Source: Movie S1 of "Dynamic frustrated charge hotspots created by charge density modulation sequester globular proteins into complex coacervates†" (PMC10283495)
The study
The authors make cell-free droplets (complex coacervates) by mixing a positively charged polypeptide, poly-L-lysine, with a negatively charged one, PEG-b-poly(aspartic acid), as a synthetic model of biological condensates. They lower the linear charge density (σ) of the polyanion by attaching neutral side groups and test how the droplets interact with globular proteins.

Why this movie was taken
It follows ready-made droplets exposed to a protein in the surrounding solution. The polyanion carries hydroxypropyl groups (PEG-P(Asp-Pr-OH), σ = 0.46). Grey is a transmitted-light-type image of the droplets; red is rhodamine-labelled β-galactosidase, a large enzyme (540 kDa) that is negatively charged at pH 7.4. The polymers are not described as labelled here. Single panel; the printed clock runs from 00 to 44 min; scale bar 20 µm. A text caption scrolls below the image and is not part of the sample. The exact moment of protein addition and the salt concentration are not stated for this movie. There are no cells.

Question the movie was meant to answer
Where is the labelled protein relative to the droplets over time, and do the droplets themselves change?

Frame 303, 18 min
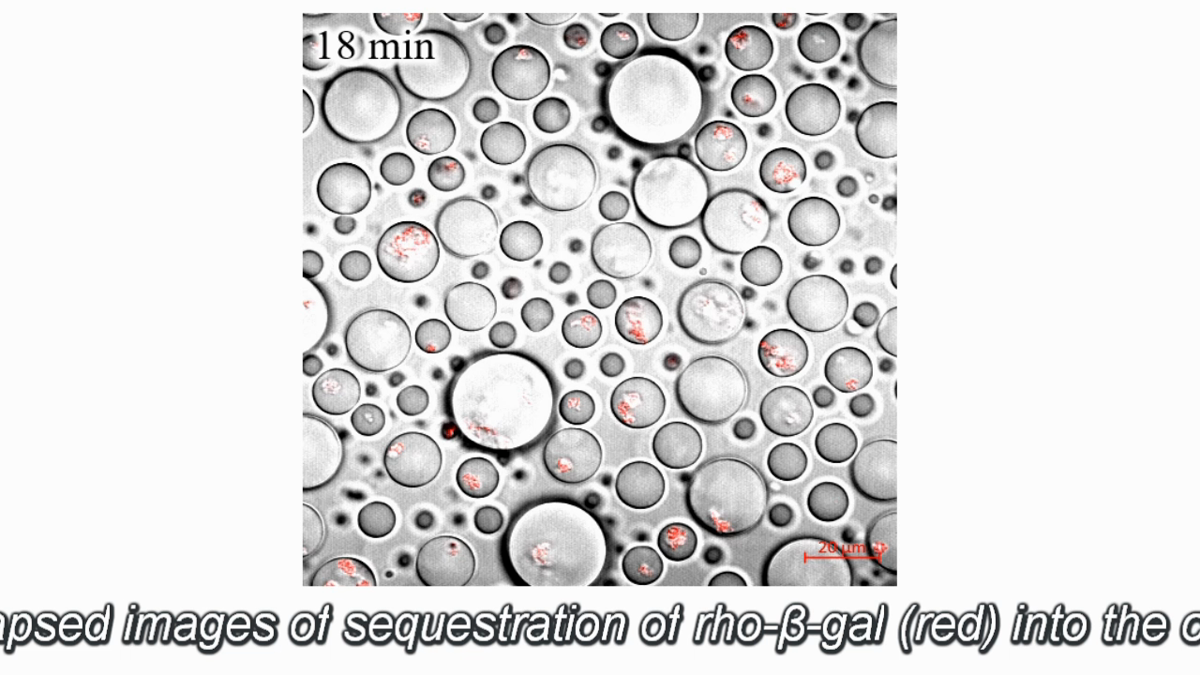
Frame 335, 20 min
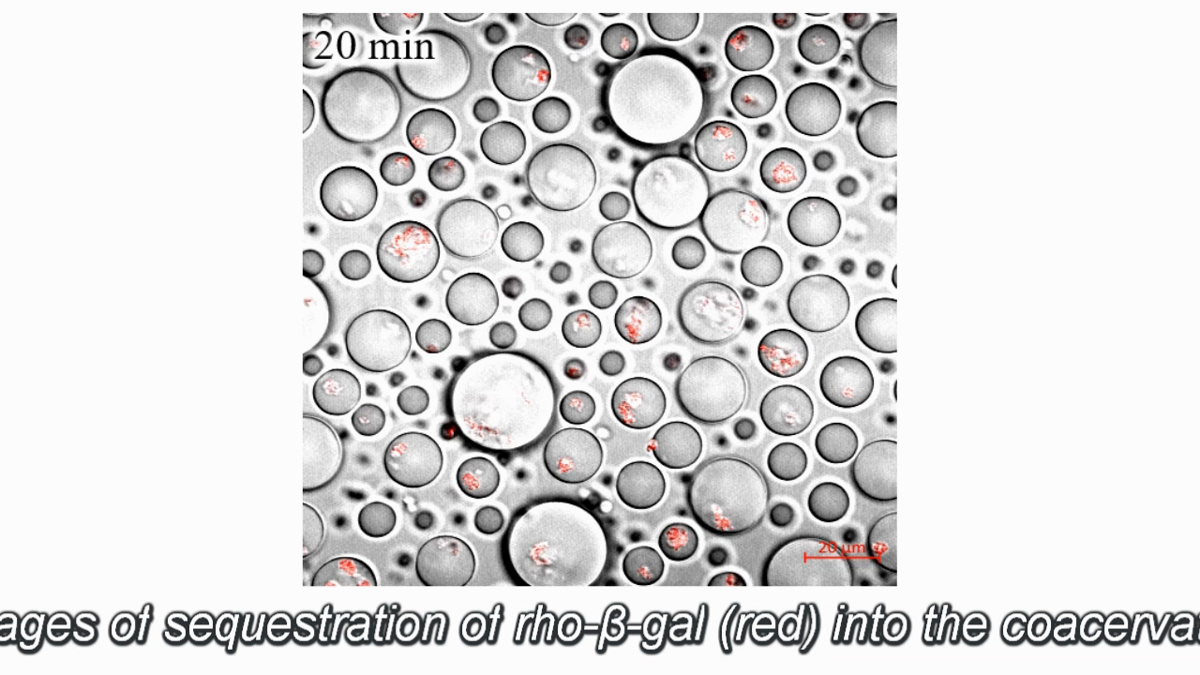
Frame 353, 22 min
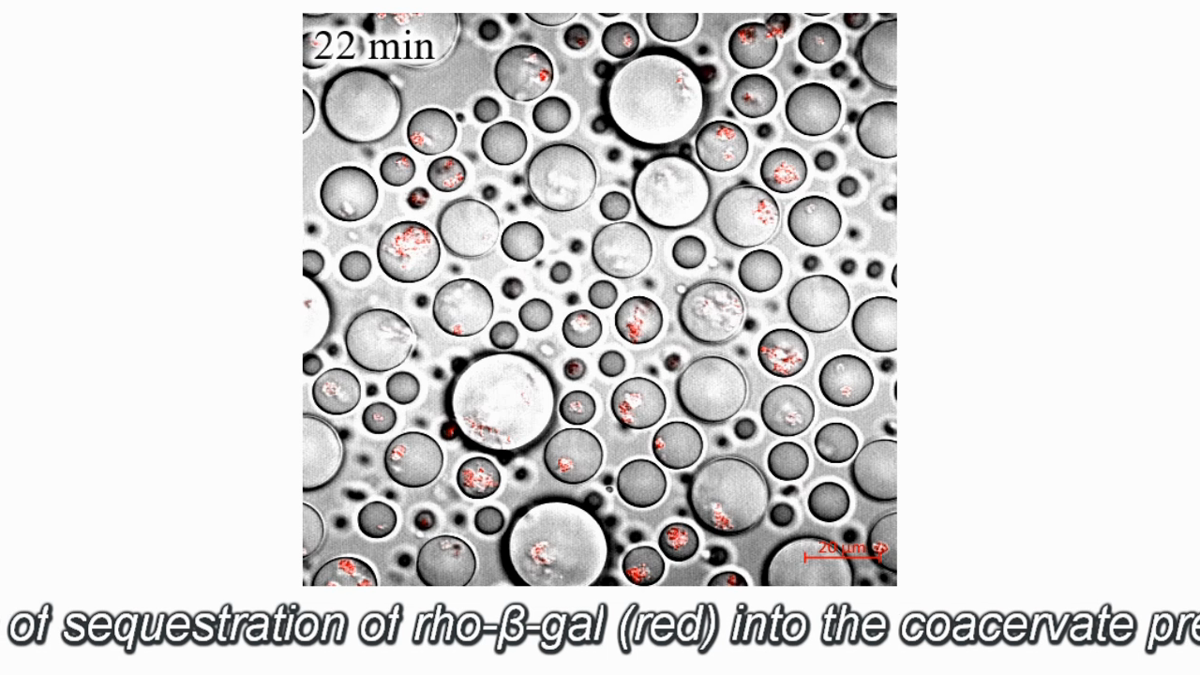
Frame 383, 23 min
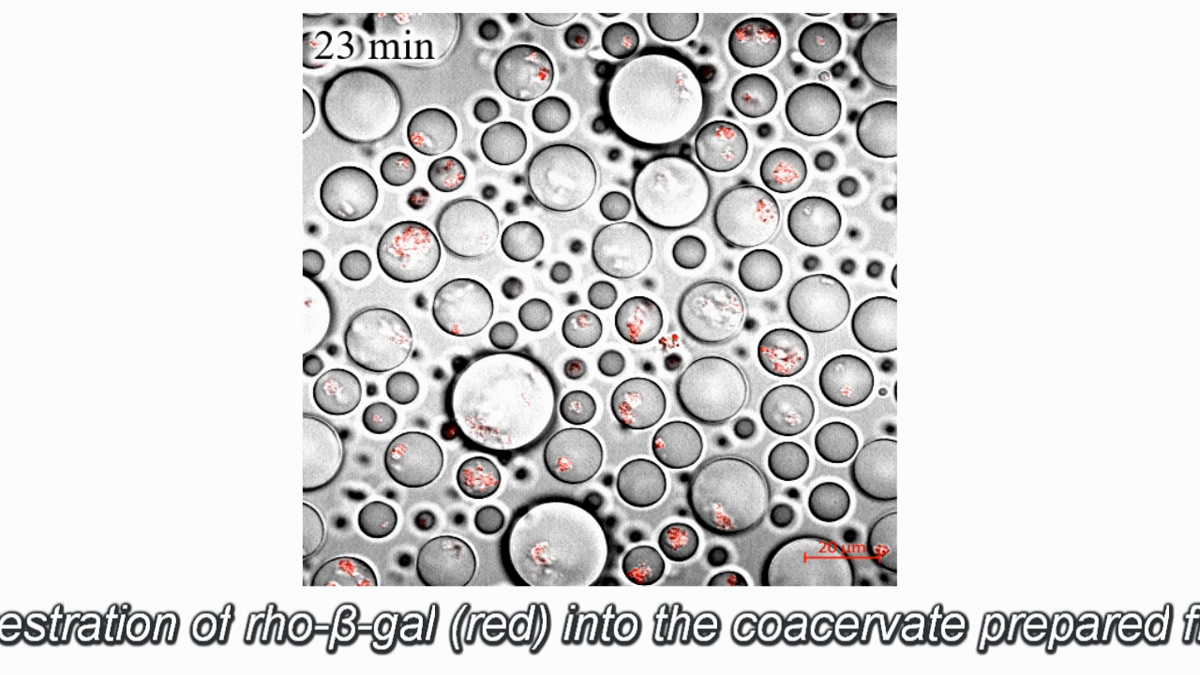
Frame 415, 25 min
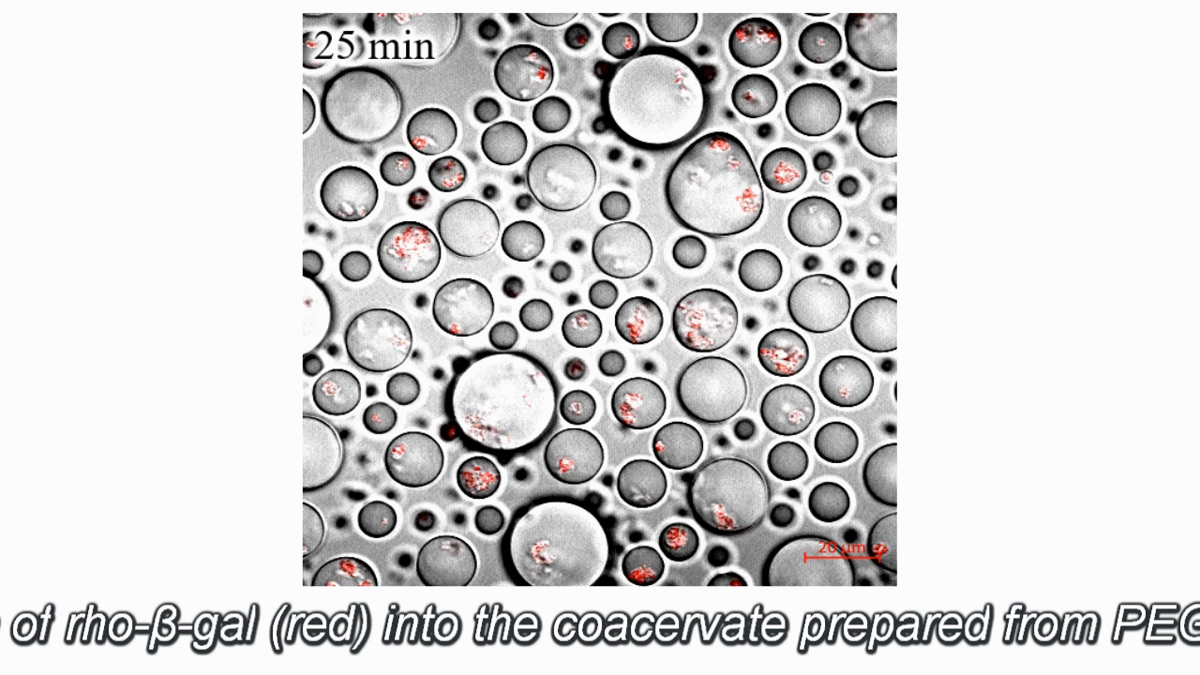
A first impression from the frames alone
Β-Galactosidase clumps may trigger fusion of droplets that had sat side by side unfused. In the frames, several neighbours stayed separate for many minutes and then merged within a step or two of labelled or bright granular material reaching the contact. At lower right, a clump lay at the waist of the pair as it joined at 17 min. Bright material deformed a droplet's edge at 28 min just before fusion at 29 min. A clump spanned the gap from 37 min before fusion by 40 min. At upper left, a labelled dark body lay beneath a long-lived trio at 38-39 min, and all had become one droplet by 40 min. PEG chains and surface charge can plausibly slow coalescence (established knowledge). A clump wetted by both droplets could bridge that barrier and pull them together, as wetted particles do between liquid drops. The enzyme aggregates would then drive coarsening as well as being cargo. This is inference: clumps and fusion both become common over the same period, early fusions needed no visible clump, and label in saturated areas is hidden.

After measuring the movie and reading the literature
An enzyme clump strand precedes one droplet fusion
In one of 16 counted droplet fusions, a strand of labelled enzyme spanned a gap of about 10 µm and the droplet then moved across and fused, but most fusions showed no clump at the contact beforehand and a like-for-like rate test found no reliable effect of clumps.

Synthetic polypeptide droplets take up labelled β-galactosidase as clumps, and over 44 minutes many droplets fuse. The first reader proposed that clumps reaching a contact trigger fusion. The two tests this needs come first. A like-for-like fusion rate does not support it: 1 fusion in 128 pair-minutes with label at the contact against 4 in 1624 without (p=0.32), and by pair 1/26 against 4/149 (p=0.56). Only 5 of 16 fusions could enter that table, so it is weak evidence either way. An enzyme-free control does not exist. I withdraw my earlier odds ratios, which mixed event sets.

The named fusions are real but their timing is mixed. At lower right, clump and neck appear in the same image. At upper left, the labelled body had been present since 18 min and looked unchanged for eight minutes before fusion. The lower-left event stands out: a labelled strand appears at 37 min across about 10 µm, the lower droplet moves up, facing edges become pointed, and the two are one by 40 min. Two tracked bystanders moved 1 px or less per step; a third vanished by 39 min. This is 1 of 16 fusions.

Across the 16, six had label at the contact one image earlier, against 1.9 expected from rotating the test disc around the same droplets (p=0.003). The excess is sensitive: with other thresholds and disc sizes p runs from 0.0004 to 0.17, and for close pairs from 0.002 to 0.69. Ten of 16 fusions had no label at the contact beforehand, and carrying a clump elsewhere made no detectable difference. Clean droplets fused at 9-10 and 31-32 min. Other labelled contacts lasted 8-21 scored minutes unfused, and a labelled body sat beside the largest droplet from 13 to 26 min.

In S3, merging follows red-spot arrival, but contacts were not scored and wetting confounds it; S2 counts were unreliable.

The source paper presents uptake and granules; I found nothing on fusion in the passages, Figs 1 and 2, or supplement pages 29-31. Filament-pulled droplets and protein-glued oil drops are the nearest opened work; eight searches gave no coacervate case.

What is seen is one strand followed by approach and fusion, and a fragile contact excess. Pulling, triggering and any general role in coarsening are untested. Ordinary coalescence is enough for most events. Fast stacks with enzyme-free and inert-bead controls would decide it.

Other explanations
(a) Ordinary coalescence with clumps as bystanders. For: 10/16 fusions without prior contact label, clean fusions at 9-10 and 31-32 min, no rate difference in the matched table. Against: the strand event; rotated-position excess at some settings. About 45% as the whole account.
(b) Flow or settling brings both clumps and moving droplets. For: several fusions across the field at 26-28 min; clumps arrive from solution. Against: two bystanders of the strand event stayed within 1 px per step; a third vanished by 39 min, so local disturbance is not excluded. About 25% as a contributor.
(c) Reverse order: fusion carries clumps to the neck or into focus. For: clump and neck together at 17 min. Against: strand 3 min before one fusion. Likely for some events.
(d) Soluble enzyme changes all droplet surfaces. For: S3 merging follows β-gal arrival. Against: does not predict a strand. Not excluded; needs an enzyme-free control.
(e) Display artefact. Thresholded red hides label over white; it does not make the strand, visible in grey too.

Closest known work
Nearest opened: PMC9454263 (passages): filaments link floating droplets and pull them together by elastocapillary force. Same: strand-driven approach. Differs: amphiphile filaments at an air-water surface. PMC13725418 (opened, passages): pea-protein nanoparticles glue oil drops by binding both interfaces. Same: protein bridging. Differs: adhesion, with a barrier against coalescence. PMC11063173 (opened, passages): DNA coacervate wetting and fusion set by binders; no aggregates. PMC10283495 (source, opened): same movie and granules; nothing found on fusion. Not opened, listing only: PMC11163288 (condensate interfaces coarsen aggregates), PMC8758715 (interfacial clusters stabilise condensates). Left as new: one β-gal clump strand preceding the approach and fusion of two coacervate droplets. Particle bridging in emulsions is established knowledge, no source opened.

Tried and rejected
Withdrawn: odds ratios 7.6 and 5.8, because events and background came from different sets. The matched version is 1/128 against 4/1624, p=0.32, and pair-level 1/26 against 4/149, p=0.56. Fresh against settled clumps: 34 and 94 labelled pair-minutes, too few table fusions to compare. Red gain at fusion: 4/16 events gained 40 px or more against 5% of pair-minutes, but merging and refocusing alter it. Track ends as fusions: many are detection losses. Clump anywhere in the droplet: no difference, p=0.3. S2 counts: contrast changes. S1 counts as a coarsening curve: large deformed droplets missed.

